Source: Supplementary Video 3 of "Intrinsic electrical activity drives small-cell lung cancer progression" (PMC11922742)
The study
The authors ask whether small-cell lung cancer (SCLC) cells are electrically excitable, and whether such activity matters for the tumour. They compare neuroendocrine (NE) and non-neuroendocrine cell lines from mouse and human tumours using patch-clamp recording and calcium imaging.

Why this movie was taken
It is part of the basic description of calcium activity in cultured NE cells. The cells are AD984LN_fl, a mouse SCLC NE line derived from a lymph node metastasis in a Trp53/Rb1-deleted mouse, expressing the calcium sensor GCaMP6m (greyscale, brighter when calcium rises). In the matching figure experiment, a patch pipette filled with KCl solution is pressed against the membrane of one cell within a cluster and a train of extracellular voltage pulses is applied. Single panel, one cluster, 300 frames. Frame interval, scale and the moment of stimulation are not given for this movie, and no clock is printed.

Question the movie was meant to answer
Does calcium in the cultured cells change after local electrical stimulation, and if so, where and when?

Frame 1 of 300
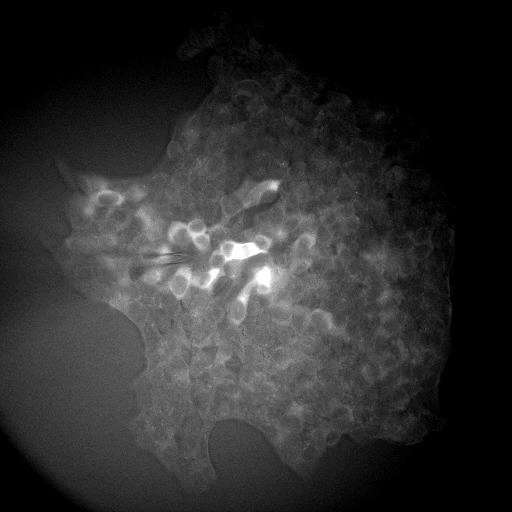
Neuroendocrine SCLC cells grow packed together, and this cluster is a continuous sheet of hundreds of tightly apposed cells with lobed edges. Their presumed normal counterparts, pulmonary neuroendocrine cells, are excitable: depolarisation opens voltage-gated calcium channels, calcium enters and triggers secretion, then pumps and exchangers clear it. If the tumour cells keep this machinery, voltage pulses from the pipette should depolarise the touched cell and raise its calcium. Neighbours could respond directly to the field, or through gap junctions or released transmitter. Local KCl leakage or mechanical pressure could also raise calcium, so timing and spread will matter.

At the start, most of the cluster is dim, consistent with low resting calcium. A minority of cells, mostly around the streaked shadow that is probably the pipette tip, are far brighter, some uniformly so. Many others show a bright cytoplasmic rim around a darker centre, as expected for GCaMP6m largely excluded from the nucleus. Two or three bright cells are elongated or joined by a process.

One frame cannot separate raised calcium from heavy sensor expression or from cells stressed by pipette contact. Their position near the pipette hints at a local disturbance, but whether pulses have begun is unknown; only change over time will show which cells are active.

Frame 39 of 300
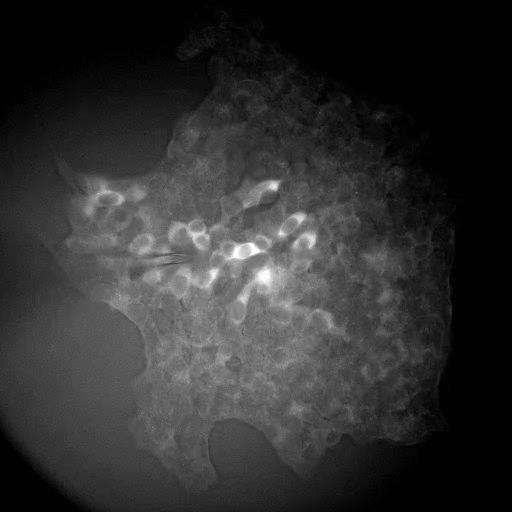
Calcium is changing cell by cell, with no wave across the cluster. Beyond the pipette tip, an elongated cell that was barely distinguishable brightens progressively into a strong cytoplasmic ring, and the cell beside it also brightens. Later, a cell next to the pipette shaft gains a clear ring. A slow change in focus could sharpen these rings, but nearby cells keep similar outlines, so raised calcium is the likelier reading for the elongated cell at least.

Meanwhile, several cells already bright near the tip dim modestly. In the brightest, a darker nucleus emerges from a nearly uniform glow, consistent with calcium falling as pumps and exchangers clear it, though bleaching could contribute.

The rises build over many frames and do not follow distance from the tip, which argues against a simple spreading KCl front. Spontaneous firing, or a delayed response in the more excitable cells, would fit. Most of the cluster stays quiet, and without a pulse marker neither can be tied to stimulation.

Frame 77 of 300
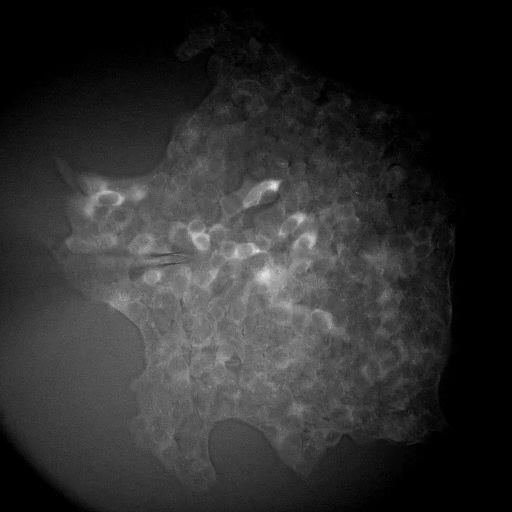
Calcium is now falling in many of the cells around and beyond the pipette tip, with no new wave through the cluster. The brightest cell dims steadily until its nucleus barely stands out from its cytoplasmic ring. The cell with a long process fades almost to the level of its neighbours, as do cells just below the tip. The elongated cell that brightened earlier stays strong at first, then weakens, so it has gone through a rise and partial fall.

Bleaching alone should dim similarly lit cells by similar fractions, yet the spindle-shaped cell above the tip, one of the pair beside it and several more distant cells stay bright. Calcium clearance by pumps and exchangers therefore probably dominates, and much of the initial brightness near the tip was raised calcium, perhaps from a disturbance before or early in recording. The persistent cells may express more sensor or hold calcium high. A small cell beside the shaft brightens slightly, though focus could contribute. None of this identifies the pulses as the trigger.

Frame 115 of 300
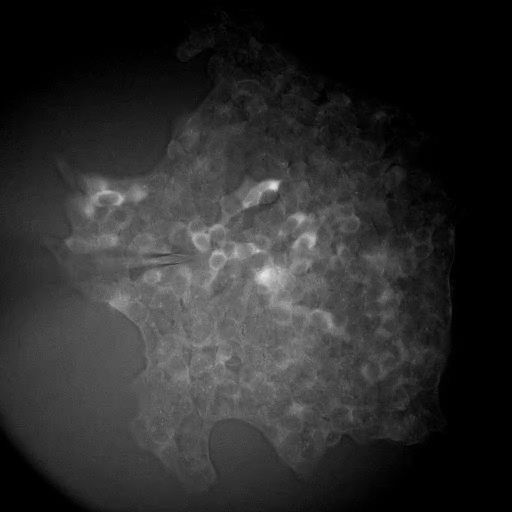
A cell just beyond the pipette tip has now switched on. Nearly indistinguishable from the sheet at first, it shows a faint outline and then, within a few frames, a strong cytoplasmic ring around a dark nucleus, still bright at the end. This is the clearest single-cell calcium rise so far near the tip, and it fits depolarisation opening voltage-gated channels, though pressure, KCl leakage or spontaneous firing remain possible.

The rise stays local: a neighbour above it brightens modestly, while most adjoining cells do not follow, so strong coupling through gap junctions looks unlikely. A cell much farther away also gains a faint ring at about the same time. Proximity to the pipette therefore does not alone decide who responds.

Meanwhile the elongated cell keeps losing calcium, as does the bright cell beside it, consistent with continued clearance. In the last few frames both reverse and brighten again, and so does the blurred bright cell beyond the tip. Cells that had been recovering can thus raise calcium again, and three of them starting within a few frames of one another hints at a shared trigger rather than separate spontaneous firing.

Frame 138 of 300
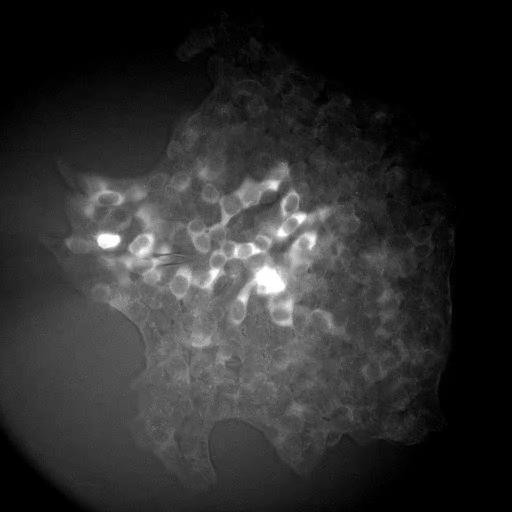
The cells around the pipette are now raising calcium as a group, the first strongly coordinated response in the movie. The elongated cell and others up to four or five cell widths beyond the tip brighten first. Cells flanking the shaft and a cell with a process follow within several frames, along with cells next to the tip, and a cell above the elongated one and one below the brightest cell gain strong rings late. Most stay bright, while the distant sheet remains quiet. Several of them were bright at the start and had since faded, so these cells can respond more than once.

The response is confined to about five cell widths from the tip, so proximity does matter, but it does not run outward from the tip: cells touching the tip are no earlier than cells several widths away. A front of KCl or transmitter creeping from the tip would not give that order. A field or fast signal reaching the whole zone, with each cell crossing its own threshold, fits better, and a pulse train starting about now could supply it. The pipette does not visibly move, which makes a fresh push less likely.

Responses are patchy, and two rings nearest the tip dim modestly, so excitability or sensor level probably differs between cells. Two cells become almost uniformly bright, nucleus included, suggesting very high calcium, though signal saturation or membrane damage could contribute.

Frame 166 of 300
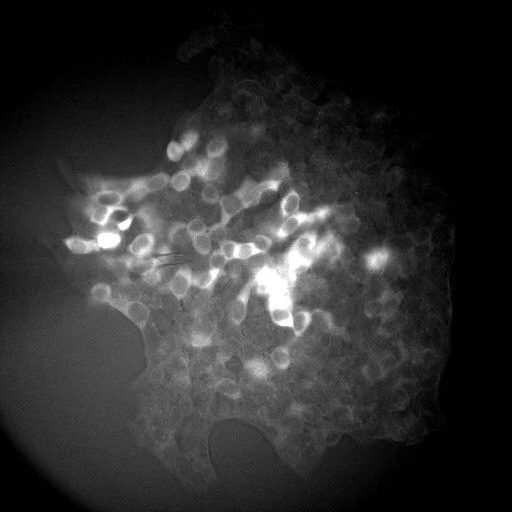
The calcium response is still recruiting cells and now reaches the cluster's free margins, while the cells that responded earlier stay bright. A pair at the upper edge brightens first, a third cell beside them later. Cells along the near margins also switch on, including one with a crescent of very bright cytoplasm. Three cells well below the tip join last.

The order is only loosely outward. An isolated, blurred cell far beyond the tip brightens well before those nearer lower cells, with mostly quiet sheet between. A contiguous gap-junction wave or KCl diffusion front alone would not easily skip so many cells, so a diffusible signal or field acting on cells of differing excitability is more likely; spontaneous firing could explain the outlier.

The lack of clear decay suggests that calcium entry continues, perhaps through ongoing pulses or lasting depolarisation, though slow clearance would look similar. Beyond the tip, bright cells merge into one patch, where saturation and out-of-focus light hide individual timing.

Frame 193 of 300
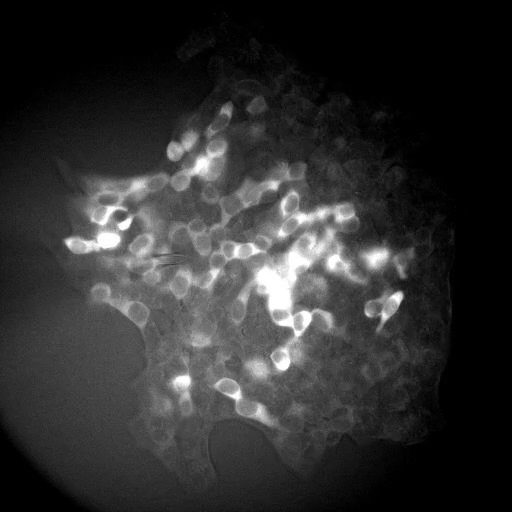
Calcium keeps rising in new cells farther from the pipette, while recovery has started in about a third of the cells recruited first, notably those flanking the shaft. Among the new responders, neighbours often switch on one after another. Near the lower notch one cell brightens first and the cell touching it follows several frames later. At the far side a round cell precedes the spindle-shaped cell against it, and toward the upper edge an elongated cell precedes a more distant one.

These staggered, strong rises argue against the electric field acting directly on every cell, which should recruit them almost together. Slow relay fits better, probably through released transmitter, potassium or limited gap-junction coupling, with each cell crossing its own threshold for calcium entry. Accumulating KCl from the pipette remains possible.

Quiet cells still lie between responders, but some may carry too little GCaMP6m to report calcium, so my earlier case against a contiguous wave based on skipped cells was too strong. Most early responders still hold much of their rise, which suggests lasting depolarisation or slow clearance, though saturation hides changes in the brightest patch.

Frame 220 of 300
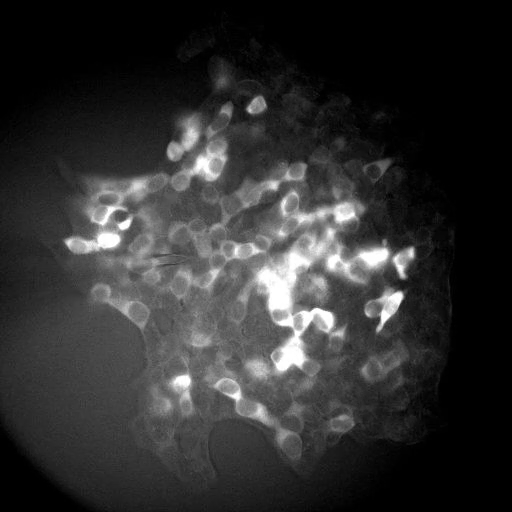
Calcium rises are still moving outward, while most early responders near the pipette are now recovering. Below the brightest patch, the blurred neighbour of an already active cell brightens first and a third cell beside them gains a ring. Close by, one cell climbs steadily before a small cell next to it switches on. Along the lower notch, the next cell beyond the active pair lights up late. Near the far and upper margins, a cell with a process and a few others appear where the sheet had been quiet.

This repeated handing on from cell to cell supports slow relay, probably by released transmitter, potassium or limited coupling; isolated late responders may have dim, sensor-poor neighbours between them.

Meanwhile, about three quarters of the first responders dim, including the cells flanking the pipette and the elongated cell beyond it. The quiet sheet fades far less, so bleaching contributes little. Calcium clearance, channel inactivation or receptor desensitisation could explain the fall. Steadily accumulating KCl would more readily keep these nearest cells high, so it looks less likely as the sole driver, though inactivation could mask it.

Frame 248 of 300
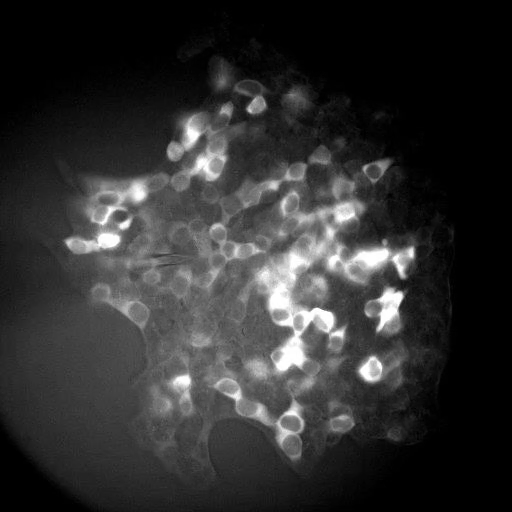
Calcium is still being recruited cell by cell at the cluster's periphery, while recovery near the pipette deepens. Toward the far lower margin, a dim cell climbs within ten to fifteen frames to near-saturation and stays there. The elongated cell against it had already risen weakly and now hardly changes, so touching cells can share the timing yet differ greatly in strength. Shortly afterward a third cell joins the round and spindle-shaped pair, extending that local chain. New cells also light up near the upper margin, and on its pipette side one cell climbs steeply in the last few frames.

The lower notch complicates simple relay: a cell between earlier responders rises only now, after the one beyond it. It was faintly visible before, so it carries GCaMP6m and was probably bypassed because it was less excitable; this weakens my suggestion that sensor-poor cells explain the gaps. Released transmitter or potassium acting on cells with different thresholds fits better than strict contact-by-contact coupling.

Most cells flanking the pipette fade further, consistent with clearance or channel inactivation. One just beyond the tip, which stayed nearly flat through the main response, brightens only now, so a cell close to the source can also be a late responder.

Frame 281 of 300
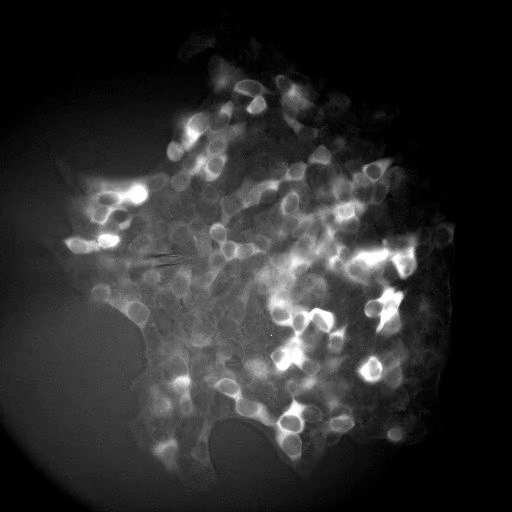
Calcium recruitment has now reached the cluster's outermost cells, while recovery extends outward from the pipette into the patch beyond its tip. That patch dims steadily, so the responses there are prolonged but finite. Calcium clearance and channel inactivation or receptor desensitisation probably outweigh entry, with bleaching a possible contributor.

Next to the spindle-shaped cell with a process near the far upper margin, several small cells gain faint rings over roughly ten frames. Cells at the upper edge follow at about the same time or slightly later, and cells in the lower lobe and at the far margin also light up. Such late, gradual rises so far out favour a diffusible signal or relay, with spontaneous activity still possible in isolated cells.

Adjacent cells still differ: near the upper margin on the pipette side, one cell climbs to a uniform, near-saturated glow while the nearby crescent-shaped cell fades. Local excitability and clearance therefore shape each response, even if the trigger is shared.

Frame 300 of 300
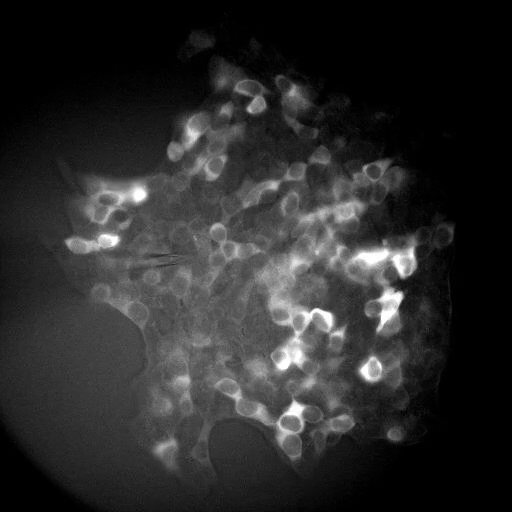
Calcium is falling through much of the responding population as the movie ends, while a few cells still join. The patch beyond the tip keeps dimming, and the cell near the upper margin that had just reached a near-saturated glow already fades from its edges. Even very strong rises can therefore begin to reverse, which makes lasting membrane damage a less likely explanation for that cell.

Recruitment has slowed to a few cells. A cell touching the bright pair by the lower notch gains a ring, as does one beside the round and spindle-shaped cells at the far side. These late neighbours again fit slow relay, probably through released transmitter or potassium. Beyond the tip, an elongated process or cell that had responded earlier and partly faded brightens a second time, and the elongated cell near it rises slightly, while the active cell it adjoins keeps dimming. That is renewed calcium entry rather than new recruitment, so recovering cells are not fully refractory.

Overall, calcium rose first within a zone around the pipette, with no clear order inside it, then patchily outward over many frames, with recovery incomplete. That pattern supports a locally triggered response, but without pulse timing, an unstimulated control or channel blockers, the movie cannot establish electrical causation or identify the messenger.

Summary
Neuroendocrine SCLC cells in this cluster raise calcium for long periods, and the rise spreads patchily away from the pipette. In normal lung neuroendocrine cells, potassium-induced depolarisation raises calcium and releases ATP, which activates adjoining cells (PMC13289943). GCaMP6m reports the balance of calcium entry and clearance, not voltage itself. At frame 1, a few cells around the pipette were already bright; most had faded by about frame 110. Between roughly frames 113 and 138, cells within about five cell widths of the tip brightened together, without clear outward order and including several that had faded. Recruitment then moved outward, very roughly one cell width per 20 frames, reaching near margins by frame 166 and the far edge by frame 281. About a quarter of the cluster's area was raised at frame 248. Recovery began in the first responders between frames 166 and 193, and those flanking the pipette had largely faded by 248 while many outer cells stayed bright. The slow spread probably reflects a diffusible signal, limited coupling or both, acting on cells with different thresholds. Recovery was incomplete at the end.

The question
Partly. Calcium clearly changes: it rises around the pipette from about frame 113, then outward and unevenly to frame 300, while cells near the pipette recover. Across the whole response, later cells lie farther out, and the order points back to within about one cell width of the tip. In the paper's unstimulated culture (Video 1), cells also switch on but with almost no ordering around any one point, and bath carbachol (Video 4) recruits most cells nearly together. A local source at the pipette is therefore well supported. That the source was electrical is not shown, because pulse timing is not marked; cells near the tip were active at frame 1, so KCl leakage or pressure remain possible, although the pipette did not visibly move when the response began. Spontaneous activity is a weaker explanation for the ordered spread. Without a frame interval or scale, neither delay nor speed can be given in real units. Sham contact, a marked pulse train and calcium-channel blockers would be needed.

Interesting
1. Several cells near the tip were bright at frame 1, dim by about 105, bright again at 166 and dim by 300. The bright areas at frames 1 and 130 overlap about seven times more than chance, so the same cells probably respond repeatedly, yet what is visible of the earlier episode stayed local. I am confident of the repeat, less of its cause. Marked pulse trains of graded strength would test whether spread has a threshold.

2. The first zone lit without outward order, but the later spread was outward. A field or fast signal may act on the zone directly and a slower messenger carry the rest; confidence is moderate. Neighbours often responded in sequence, but one cell by the lower notch and one just beyond the tip were bypassed and rose later, so excitability is unequal. Perfusion flow, receptor antagonists and gap-junction blockers would separate the routes, with a constitutive marker to correct for sensor level.

3. Cells flanking the pipette recovered while a pair at the nearby margin stayed well above rest from frame 166 to 300. Clearance or channel inactivation may differ between cells, though dose or damage could contribute; confidence is low to moderate. Paired patch-clamp and calcium recording, with a viability dye, would test this.

